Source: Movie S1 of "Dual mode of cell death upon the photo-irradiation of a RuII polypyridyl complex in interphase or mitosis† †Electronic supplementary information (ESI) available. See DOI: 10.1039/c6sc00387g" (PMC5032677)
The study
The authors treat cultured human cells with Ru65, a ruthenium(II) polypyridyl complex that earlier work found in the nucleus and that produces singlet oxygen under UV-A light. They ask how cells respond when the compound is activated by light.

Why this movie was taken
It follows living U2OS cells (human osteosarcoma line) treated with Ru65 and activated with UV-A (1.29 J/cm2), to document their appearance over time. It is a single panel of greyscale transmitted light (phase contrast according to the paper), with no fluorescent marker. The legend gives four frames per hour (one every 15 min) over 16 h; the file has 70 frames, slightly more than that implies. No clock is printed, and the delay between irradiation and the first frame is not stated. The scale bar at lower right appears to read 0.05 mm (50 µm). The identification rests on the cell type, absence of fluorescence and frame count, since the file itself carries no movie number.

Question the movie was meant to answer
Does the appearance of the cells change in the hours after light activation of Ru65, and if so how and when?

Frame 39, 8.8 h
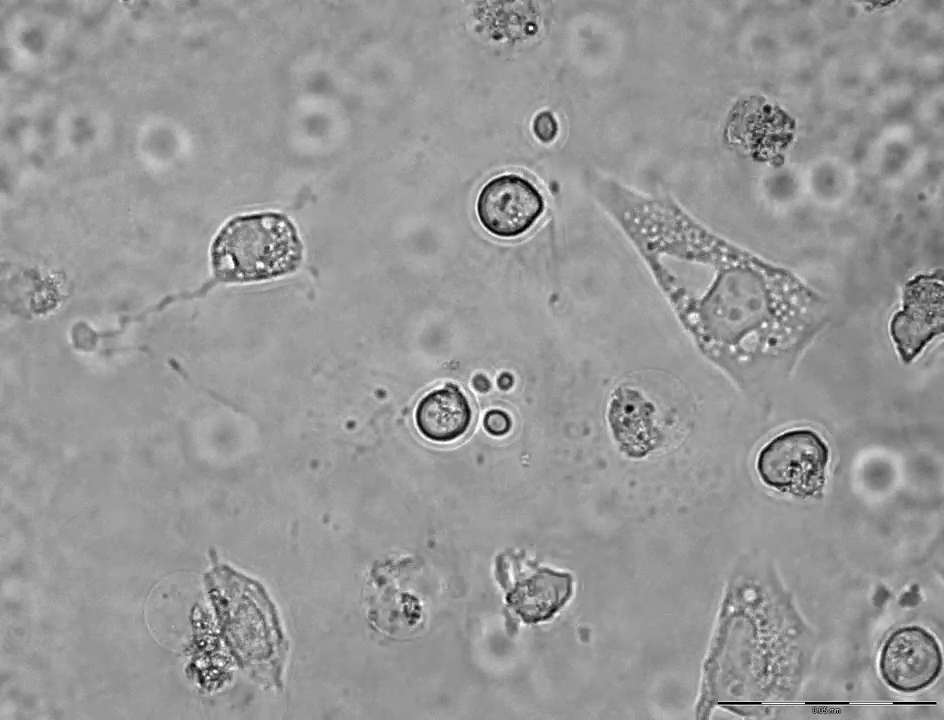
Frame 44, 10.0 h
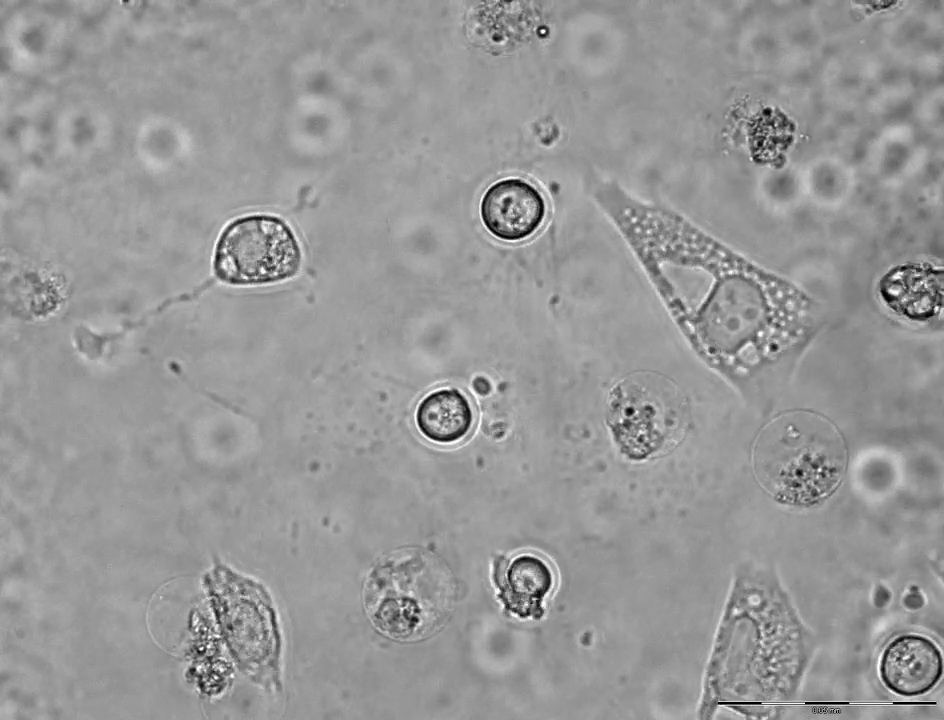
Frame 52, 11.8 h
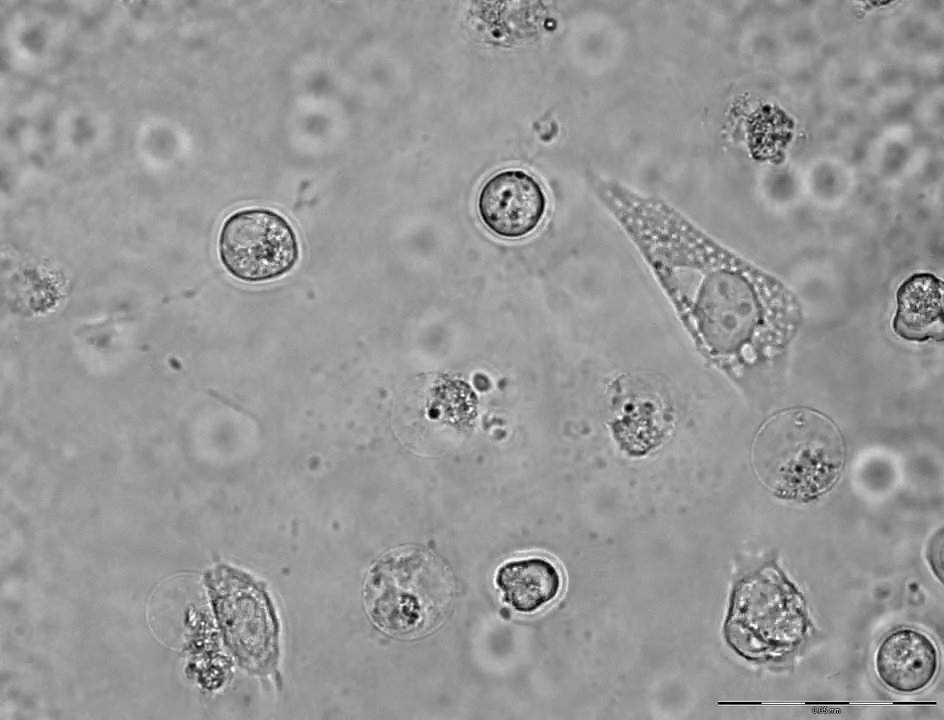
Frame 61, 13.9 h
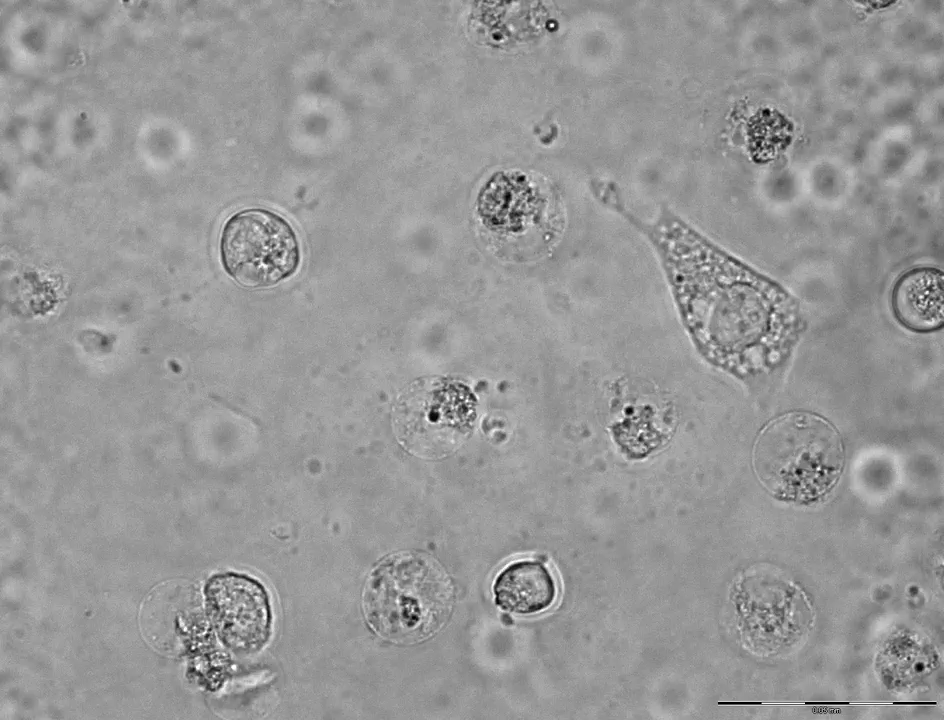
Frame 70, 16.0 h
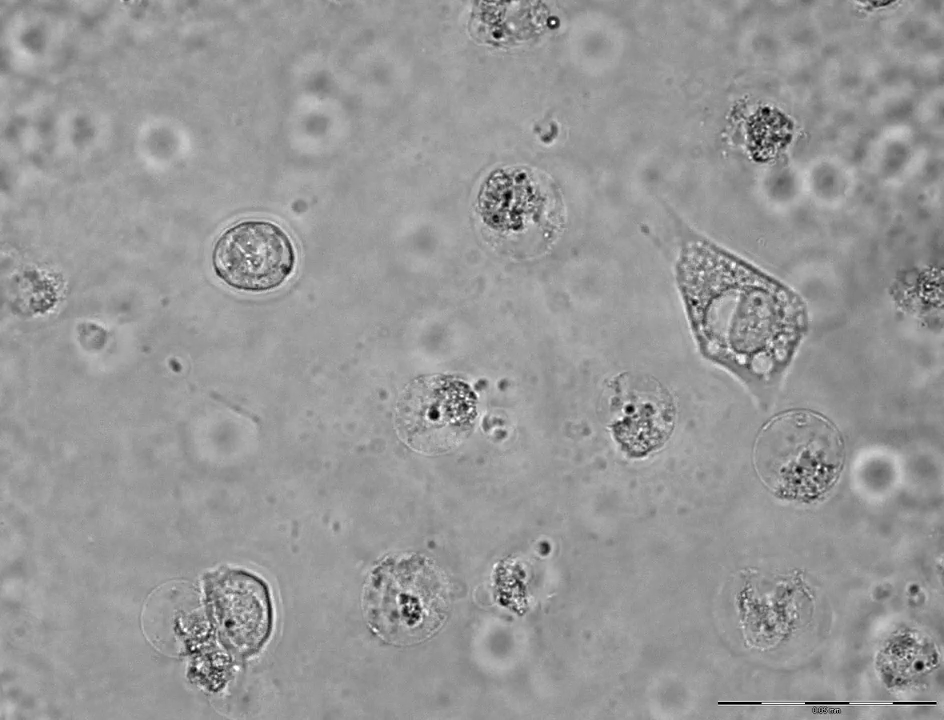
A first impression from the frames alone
Clear compartment and nucleus share one smooth round outline: possible ballooning of the nuclear envelope. Seen: from about 14.4 h to 16 h the clear compartment and the flattened nucleus look like two halves of one rounded body, divided by a nearly straight boundary. Earlier, the biggest clear spaces in several cells also lie directly against the nucleus, while small vesicles fill the rest of the cytoplasm. Known from the background: Ru65 was earlier found in the nucleus and makes singlet oxygen, which acts close to its source. Inference: the largest compartments could be dilated perinuclear space (outer nuclear membrane lifted off) or nuclear-envelope-connected ER, a different class from the small endosome-like vesicles. The notes list endosomes, macropinosomes, lysosomes and ER but do not consider the nuclear envelope. A cytoplasmic vacuole pressed on the nucleus would look similar.

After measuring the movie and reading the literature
Clear vacuole and nucleus share one round outline
In one light-damaged cell, the last still spread, a large clear compartment and the shrunken nucleus end up fitting together like two halves of one round body; whether the nuclear membrane has ballooned or an ER vacuole is pressed against the nucleus cannot be told from this movie.

What cannot be tested comes first: no membrane is labelled, so the movie cannot say whether the nuclear envelope has ballooned. The smooth shared outline rests on one cell, the only one still spread at frame 64; none of 8 cells with large vacuoles showed it at frame 14 (by eye).

That one shape is real. After Ru65 and UV-A, U2OS cells fill with clear vacuoles and die. The last spread cell ends with its nucleus and a clear compartment looking like two halves of one round body. Early, nucleus plus neighbouring vacuoles form a lumpy outline, 1.5-1.8 µm from a fitted ellipse (frames 14-50); at frames 64 and 70 this falls to 0.33 and 0.43 µm. An automatic trace confirms a smooth late edge from frame 63-64. It encloses more area than the hand outline (about 271 against 205 µm2 at frame 64), so I do not rely on the joint body matching the earlier nucleus in size. The nucleus itself shrinks, 196 to 128 µm2 between frames 50 and 64.

The history is less simple than the first reader thought. Two vacuoles beside the nucleus become one angular vacuole. It shrinks at 52-58 while curved lines cross the nucleus, and a lens with a nearly straight wall opens at 61-64. Elsewhere about 10 of 14 large vacuoles, in 6 of 8 cells, touch the nucleus at frame 14, without a shared smooth outline.

The paper concludes from ER-Tracker that vacuoles come from the ER. In Fig. 4c a vacuole along the nucleus has a faint ER-positive rim and a bright ER band between it and the nucleus. That favours a separate ER vacuole, as do the angular early shapes and the dented, bright-spotted ends of the wall. Against this, the late outline is smoother than contact requires, Fig. 4c is widefield and another cell, and perinuclear space is continuous with the ER. Published outer-membrane swelling reaches 120 nm, far below the roughly 7 µm here, though thapsigargin balloons the space visibly in electron micrographs.

Figs 4g, S6 and S9 already show vacuoles against the nucleus, without comment. S7 was not opened. The nearest paper is PMC7917763: a photosensitising extract gives U2OS cells a large nucleus-associated vacuole, indented nucleus and lamin not surrounding the vacuole. New here are the defined compound and the one-cell time course. The other two movies cannot test it.

Judgement: observation confirmed in one cell; most likely an ER vacuole indenting the nucleus; nuclear-envelope origin about one in four to five.

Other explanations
1. Dilated perinuclear space (outer nuclear membrane lifted), about 25%. For: one smooth outline, nearly straight wall, clear content, known outer-membrane swelling under ER stress. The ER lumen is continuous with the perinuclear space (established knowledge), so an ER-Tracker rim does not exclude it. Against: seen in 1 cell only, 0 of 8 early; ER band in Fig. 4c; early compartments angular and separate; published swelling in ER-stressed fibroblasts reaches 120 nm, against about 7 µm here. 
2. Gap inside the nuclear envelope, chromatin pulled aside, about 5%. For: the nucleus shrinks as the lens opens; hand-drawn joint area near the earlier nuclear area (not upheld by the automatic trace). Against: grey level of vacuole fluid; a vacuole remnant stays beside the nucleus at 56-62 and the wall moves on from there. 
3. Endosome, macropinosome or lysosome, about 5%. For: position allows it. Against: ER-Tracker rim in the paper. No LAMP1 or dextran data in the passages read. 
4. Projection or focus, a vacuole sliding under or over the nucleus. It may contribute (curved lines at 53-57), but the wall persists through 61-70, so not the whole account.

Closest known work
Nearest: PMC7917763 (opened). U2OS and other human cells given a light-activated plant extract form one large 'nuclear associated vacuole' plus small vesicles; the nucleus is indented, lamin A/C is intense at the junction and does not surround the vacuole. Same: cell line, light dependence, morphology, two size classes. Left as new here: a defined ruthenium compound, and a time course in one cell of collapse, re-opening and a smooth joint outline. 
PMC12238333 (opened): thapsigargin balloons the perinuclear space by electron microscopy in mast-like cells and macrophages; different trigger, cells and time scale. 
PMC10264389 (opened): ER stress disassembles LINC and swells the outer nuclear membrane, up to 120 nm; same proposed compartment, far smaller. 
PMC10120328 (abstract opening only): autosis. 
PMC5032677 (source, opened): ER-derived vacuoles, no nuclear-envelope claim found.

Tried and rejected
Drift as the cause: rejected after registration. A stable compartment: rejected. A smooth joint outline in early cells: not found (0 of 8 by eye; measured only in the one long-lived cell). Joint area equal to the earlier nuclear area: withdrawn, because hand outline (205 µm2) and automatic trace (about 271 µm2) disagree at frame 64. Grey level separates the compartment from nucleoplasm but not ER from perinuclear space. Wall profiles show strong bright-dark edges but cannot count membranes. One script failed on syntax. No chance model for vacuole-nucleus contact, no repeat of hand outlines.

